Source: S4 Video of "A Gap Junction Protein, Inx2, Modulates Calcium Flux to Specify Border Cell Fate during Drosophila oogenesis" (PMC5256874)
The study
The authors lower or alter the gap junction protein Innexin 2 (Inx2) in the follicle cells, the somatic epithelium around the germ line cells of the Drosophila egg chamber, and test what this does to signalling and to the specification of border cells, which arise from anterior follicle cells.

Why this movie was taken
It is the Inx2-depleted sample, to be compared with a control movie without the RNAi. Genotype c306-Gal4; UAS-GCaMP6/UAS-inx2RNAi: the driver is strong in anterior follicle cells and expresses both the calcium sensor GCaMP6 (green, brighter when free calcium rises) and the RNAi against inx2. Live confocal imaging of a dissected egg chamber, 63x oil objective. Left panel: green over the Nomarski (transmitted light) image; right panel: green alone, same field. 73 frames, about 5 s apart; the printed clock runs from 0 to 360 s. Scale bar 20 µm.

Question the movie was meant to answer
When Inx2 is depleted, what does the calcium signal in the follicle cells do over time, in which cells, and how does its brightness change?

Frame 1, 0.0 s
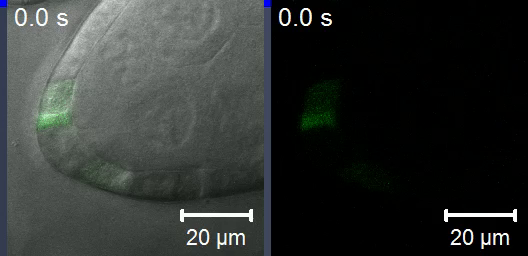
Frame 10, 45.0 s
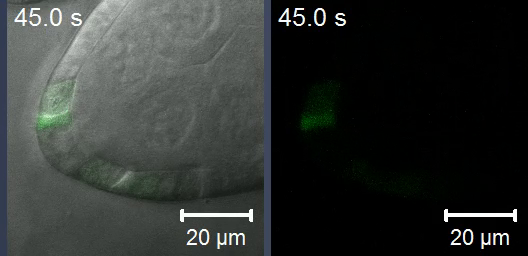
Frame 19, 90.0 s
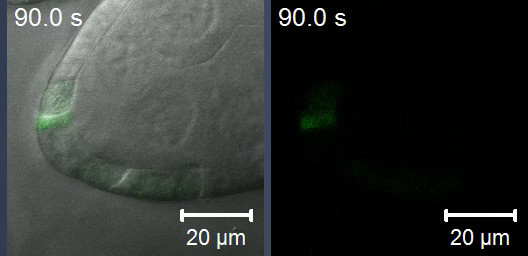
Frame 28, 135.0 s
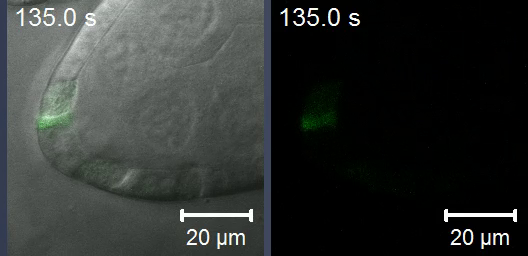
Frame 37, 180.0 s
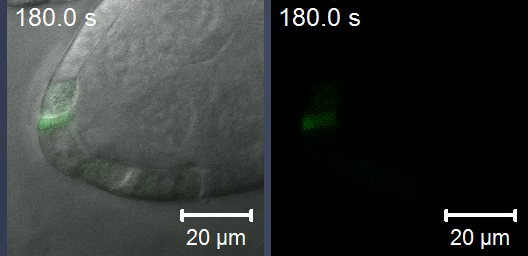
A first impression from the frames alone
Two adjacent follicle territories start calcium rises about 40 s apart but peak and end together despite Inx2 depletion. Seen: the inner cell brightens between 5 and 10 s. The territory beyond it creeps up from about 25 s and then brightens sharply at 45-50 s. Both peak at about 70-75 s, are half gone by 90-95 s and mostly gone by 105 s, while the first members only fade. Established: in wing discs, Inx2 knockdown abolishes large waves but leaves local flashes. Inference: independent releases should not normally share an ending. Slow, threshold-like recruitment through residual Inx2 or another innexin, after which the pair acts as one compartment, would explain the ordered start and joint end. A shared external signal that fades for both cells is the main alternative.

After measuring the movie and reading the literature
One delayed calcium hop after Inx2 knockdown
In one fly egg chamber with the gap junction protein Inx2 reduced by RNAi, a weak calcium rise entered the next stretch of the cell layer about 40 seconds after the first, and both stretches then brightened and faded together, an event that the paper does not plot and that sits badly with its statement that no transmission was detected.

What cannot be tested comes first. This is one event in one Inx2-depleted chamber, the only such calcium movie. There is no blocker, membrane marker or Inx2 stain, so the route of the signal and the cause of its delay remain inference.

What is seen is clear. In the dim lower group, territory A is lit from the start. B jumps between 5 and 10 s (half-rise 8 s), and the front halts at a fixed place for about 35 s. C, about 10 µm further on, creeps up from 25-35 s and jumps at 45-50 s (half-rise 47 s). B and C are half gone at 88 and 92 s. As C ignites, B rises a second time, and the two traces stay locked until they fall (detrended correlation 0.93-0.94). Tissue shift, focus, keyframes and bleed do not explain this.

I favour recruitment through a border that still conducts, at about 55%. A shared trigger, perhaps germline, is the main rival: part of A also falls a little faster at that time, though the bright and upper cells do not. One long cell is next, because no clear membrane is visible where B halts, only nucleus-like bodies either side.

The first reader's further idea, that knockdown shapes this timing, is not supported. In S12, with Inx2 intact, an active cell's neighbour joins only at 56 s and they peak together near 65 s, although they end 15-20 s apart. That is 1 of 3 Inx2-intact movies traced. In S3 and S7 the measured blocks mostly join within about 0-11 s, and their ends are sometimes shared and sometimes staggered. B and C are dim and may be weakly depleted, since sensor and RNAi share a driver.

The source paper states that no transmission to neighbours was detected, citing Fig 5B and 5D. Those panels cover about 170-290 s and four cells near the bright cell. That event indeed recruits no neighbour clearly. The earlier event is outside the plotted time and cells and looks like transmission. So the statement may be too absolute for this movie, by 1 event; reduced and patchy spread would fit both events. Nothing here speaks against the paper's wider conclusion.

Short-range spread after Inx2 loss is already described in wing discs (PMC4980486), and residual Inx2 protein under this group's RNAi is reported in their later paper. This is a new case of a known kind. Several knockdown chambers with a membrane marker and Inx2 staining at the B-C border would decide it.

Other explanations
1. Shared external or germline trigger (about 0.20). For: common second rise and end; nurse-cell flux coincident with follicle-cell flux in later work; part of A falls slightly faster at the same time. Against: bright and upper cells do not follow; B starts 39 s before C at a fixed edge. Not excluded: the sensor is not driven in nurse cells here.
2. B and C are one long or obliquely cut cell (about 0.13). For: no clear membrane at B's edge; the clear ones are about 20 µm apart. Against: a 35-s halt within one cytoplasm; two nucleus-like bodies and a dip between B and C.
3. Coincidence of independent events (about 0.10). Against: adjacency and B's second rise. With 1 event no chance rate can be estimated.
4. Focus, drift, bleed or compression (about 0.02). Against: a check.
Qualifier: B and C are dim, and GCaMP and RNAi share c306-Gal4, so they may be weakly depleted cells; driver level cannot be separated from calcium level here.

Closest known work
Nearest: PMC4980486 (opened). Wing discs with Inx2 knockdown lose long-range waves but show 'sparkles' in single cells or small groups that 'could sometimes be seen to propagate across neighbouring cells for short distances'; waves enter inx2 mutant clones for a few cells. Same: short-range spread after Inx2 loss. Left as new: the ovary, and in 1 event the halt, second rise and joint end.
PMC8330916 (opened): same group and tissue; residual Inx2 under inx2RNAi; nurse cell-follicle cell flux; repeats that Inx2 depletion inhibits flux. No pairwise timing in passages read.
PMC8601605 (opened): lower gap junction permeability favours spikes over waves.
PMC5317010 (opened): waves need gap junctions; local spikes.
PMC2631599 (opened): Inx1, Inx2, Inx3 in follicle cells; no calcium imaging.
PMC8496311 (opened): of four innexins only Inx2 is needed for stretched-cell flattening; no knockdown calcium imaging in passages read.
All were read in passages, not in full.

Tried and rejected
First centreline missed the tissue, redone in a check. Drift, focus jump, keyframe artefact, bleed from B to C and global fading tested and rejected. Joint ending peculiar to knockdown: rejected, some control blocks end together. Delayed joining peculiar to knockdown: rejected, seen in S12. A wholly outside the joint end: not fully upheld, two of four segments fall somewhat faster. General transmission in S4: not upheld, the 190 s event recruits no neighbour clearly. An earlier draft said control neighbours join within 0-5 s; the traces give up to about 11 s in one S3 event, so this is corrected.

